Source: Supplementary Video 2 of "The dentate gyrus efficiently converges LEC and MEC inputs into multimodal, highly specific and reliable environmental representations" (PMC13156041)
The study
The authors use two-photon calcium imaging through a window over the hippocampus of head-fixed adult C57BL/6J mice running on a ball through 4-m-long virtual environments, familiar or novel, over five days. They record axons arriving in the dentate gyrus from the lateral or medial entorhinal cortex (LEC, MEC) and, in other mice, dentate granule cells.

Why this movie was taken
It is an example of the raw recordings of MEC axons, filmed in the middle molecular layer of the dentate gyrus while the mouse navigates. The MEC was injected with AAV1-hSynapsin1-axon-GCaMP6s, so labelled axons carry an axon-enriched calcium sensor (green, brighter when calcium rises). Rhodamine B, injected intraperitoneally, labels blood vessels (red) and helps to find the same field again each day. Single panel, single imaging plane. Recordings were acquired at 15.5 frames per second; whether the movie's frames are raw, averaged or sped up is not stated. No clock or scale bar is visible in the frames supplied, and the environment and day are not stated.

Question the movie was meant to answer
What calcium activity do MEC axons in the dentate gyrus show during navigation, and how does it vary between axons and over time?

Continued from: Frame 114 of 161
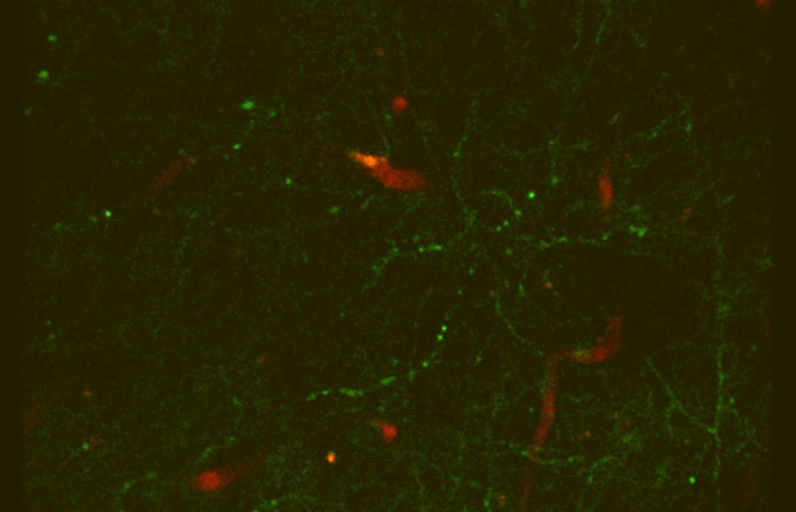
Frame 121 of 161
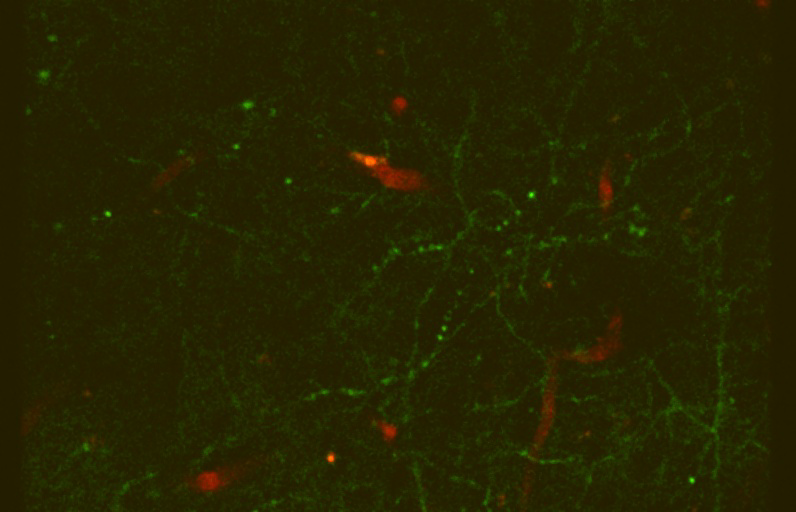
A third set of MEC axon segments fires together. A fibre running down from the upper central beaded axon, an oblique fibre rising from the lower central axon, a looping fibre at the upper right, another crossing the long vessel toward the oblique branch and a faint fibre at the far upper left all brighten, and each passes about half of its rise within frames 117–119. Most started near background. Such synchrony across the field suggests branches of one axon or a few axons driven by the same MEC activity; the rise over about ten frames is only slightly longer than the running average would impose on a sharp burst.

The loop at the upper right is not the upper-right axon seen earlier, which keeps fading below it. The arch and the left-hand stretch of the lower central axon also weaken, and the upper beaded axon gains little, so this is not a general increase in input or brightness.

The small puncta and the vessels stay steady, making a depth shift an unlikely cause. Running could drive such a group, but speed is not shown.

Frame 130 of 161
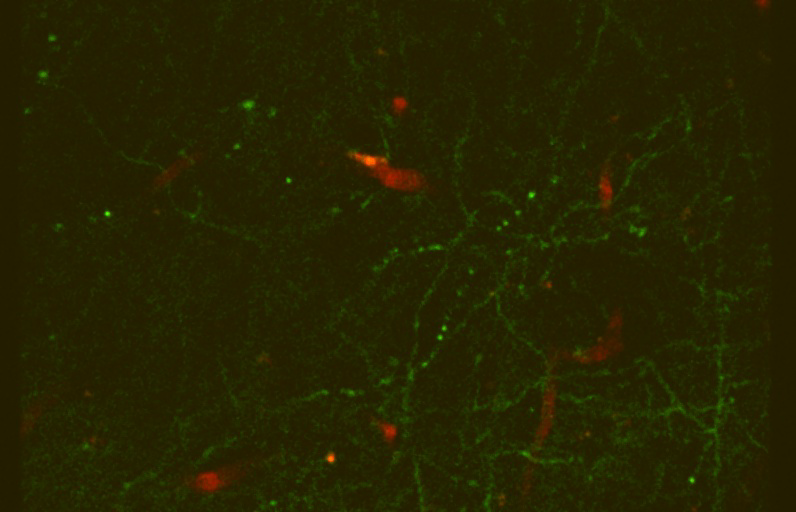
The third set of MEC axon segments reaches its peak between about frames 124 and 131. The fibre below the upper central beaded axon becomes nearly continuous, passes the lower central axon and resumes beyond the small lower vessel; these two parts have risen together, so they are probably one axon. The oblique fibre, the loop at the upper right, the branch across the long vessel and the upper-left fibre crest over the same frames, as expected for one shared calcium event.

The lower central axon does not share it. Its left-hand stretch loses about a fifth of its signal as the third set passes across it, so the two cross and carry different spikes. The first set falls to its lowest level since the opening frames near frame 127, leaving the field dominated by a different group.

The three bright beads above that stretch hold their brightness while fibres beside them change, which supports fixed resting or autofluorescent material. No puncta or vessels change with the event, so probably MEC firing, not depth, produces it.

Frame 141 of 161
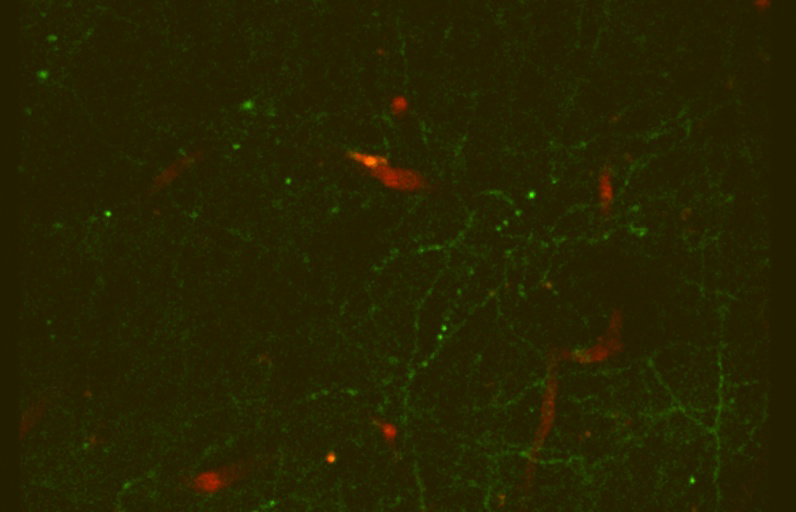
Two MEC axon groups move in opposite directions. The third set decays: the fibre below the upper central beaded axon, the loop at the upper right and the branch across the long vessel lose about a fifth to a third of their signal, as calcium would after a shared burst ends. The curved fibre down to the bent vessel halves, and the fork on the oblique branch fades as well.

The first set fires again, weakly. The arch above the row of puncta, the upper descending axon above the upper vessels and the fibre crossing the long vessel rise together to a peak near frame 139, with the same partners as in its earlier, larger events. Recurrence of one group across separate branches makes it likely that they belong to a single axon, though axons sharing input remain possible.

The upper central beaded axon and the central horizontal axon dim together, so they may also be one axon. The bright puncta keep their brightness throughout, including the three beads on the lower central axon, whose left-hand stretch loses about a third.

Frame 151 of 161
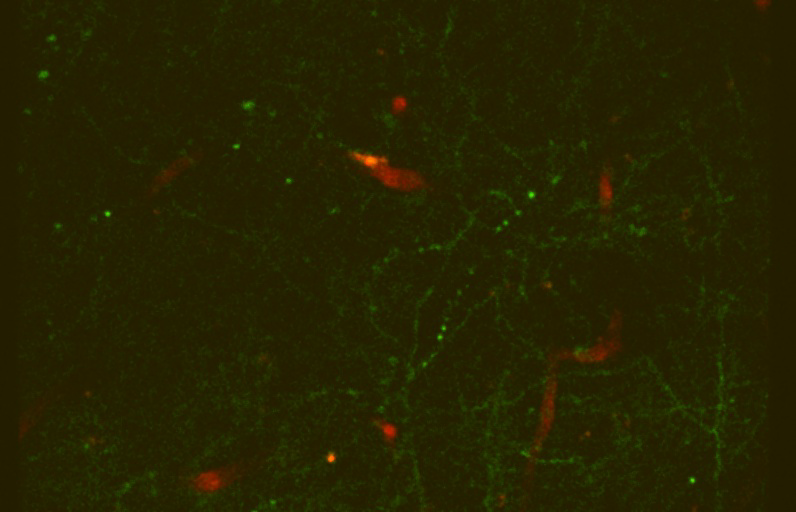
The weak recurrence in the first set of MEC axon segments ends: the upper descending axon, the arch and the fibre crossing the long vessel fall back together. The third set remains partly active, with the fibre below the upper central beaded axon and the branch across the long vessel holding near their reduced levels while the loop at the upper right continues to fade.

A few single axons brighten instead. A fibre at the top edge right of the upper descending axon about doubles, a thin zigzag fibre below it emerges, a vertical fibre left of the long vessel strengthens and one near the far-right axon becomes clearer. They are probably independent, sparse calcium rises.

The upper central beaded axon loses another quarter of its signal. The thin fibre curving down from its left end stands out more because of this, but hardly changes in brightness, so it need not be the same axon. The left-hand stretch of the lower central axon continues to fade as the three beads above it hold, and vessels and puncta stay steady.

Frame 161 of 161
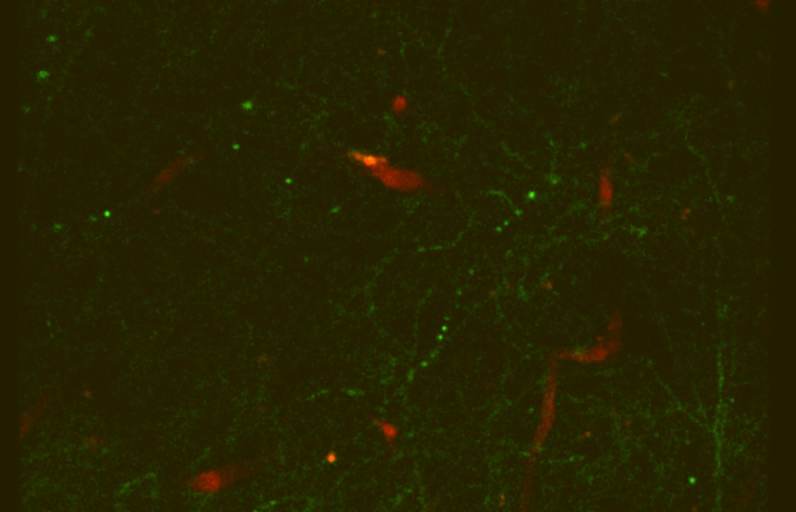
Most active MEC axons fade as the movie ends. The third set loses more calcium: the fibre below the upper central beaded axon, the branch across the long vessel and the loop at the upper right decline together, and the oblique branch to the far-right axon dims. The upper beaded axon falls by another third to about a fifth of its starting signal. The small puncta have mostly kept theirs, so general bleaching or defocus cannot explain so large a loss, and a long period of activity ending is more likely.

A few axons persist or strengthen. The fibre near the upper part of the far-right axon gains slightly, the zigzag fibre holds its recent level, and the lower part of the far-right axon is steady, showing that the quieting is selective. The long vessel's lower end looks clearer by only a small amount, probably from dye and blood cells moving within it.

The bright beads on the lower central axon persist after its left-hand stretch has largely faded. The axons have thus shown shared, staggered calcium rises and decays, superimposed on constant puncta.

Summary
MEC axons carry spikes through the middle molecular layer, where they excite granule-cell dendrites; axon-GCaMP6s reports the calcium that each spike admits. At frame 1 only a few beaded central axons stand out. From about frame 12 a first set of segments (the upper descending axon, arch, upper-right axon and fibre crossing the long vessel) rises together, steps up to a peak near 57, decays, and rises again weakly near 90 and 139. A second set (the left-of-centre axon, the branch beyond the bent vessel and an upper-left axon) rises over frames 22–45, holds, and decays by about 93. A third set, spread from the upper left to the lower right, fires around 114–130 and then fades.

Calcium activity explains these changes better than depth shifts. Small puncta and the vessels hold nearly constant, while separate segments of one set rise and fall together. Each displayed frame behaves like a running average over about seven frames, which spreads sharp onsets into ramps. The study's granule-cell movie, displayed the same way, shows cell bodies rising and decaying over similar numbers of frames.

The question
The movie shows that MEC axons have sparse, staggered calcium activity. Members of a set change almost together, but sets differ in onset, duration and repetition: the first is active for over 100 frames with repeats, the second has one long event, and the third starts only after the second has ended. Other axons follow their own course. The left-edge fibre is active around 50–75, the upper beaded axon falls from the start to about a fifth of its signal, and the far-right axon stays nearly level. If these are acquisition frames, the movie lasts about 10 s and decays have time constants of about 1–2 s, plausible for GCaMP6s after trains of spikes. Frame timing is not stated, single spikes cannot be resolved, and without position or speed the activity cannot be linked to navigation.

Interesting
1. Widely separated segments share repeated rises, including the small ones near frames 90 and 139. They may be branches of one MEC axon, or axons of several neurons with common drive. Confidence is high that they covary, moderate for one axon. Tracing the fibres through a volume, or labelling single neurons sparsely, would decide. In MEC, stellate cells, which project to the dentate gyrus, span several functional classes (PMC6140717), so each set could carry a different signal; aligning traces to position and speed would test that.

2. Isolated puncta, including those at the upper left and three beads on the lower central axon, hold their brightness as nearby shafts fade. They could be boutons with much sensor or high resting calcium, or autofluorescent granules. Persistence is clear; identity is uncertain. Imaging at a calcium-insensitive wavelength, in unlabelled tissue, and with a bouton marker would separate these.

3. The upper beaded axon declines stepwise from frame 1 to about a fifth of its signal, with small rises on the way, and the central horizontal axon follows a similar course. A long firing episode ending is likelier than bleaching, because puncta and the far-right axon do not decline similarly. Confidence is moderate. Longer recordings over repeated laps would show whether the signal returns at the same place.

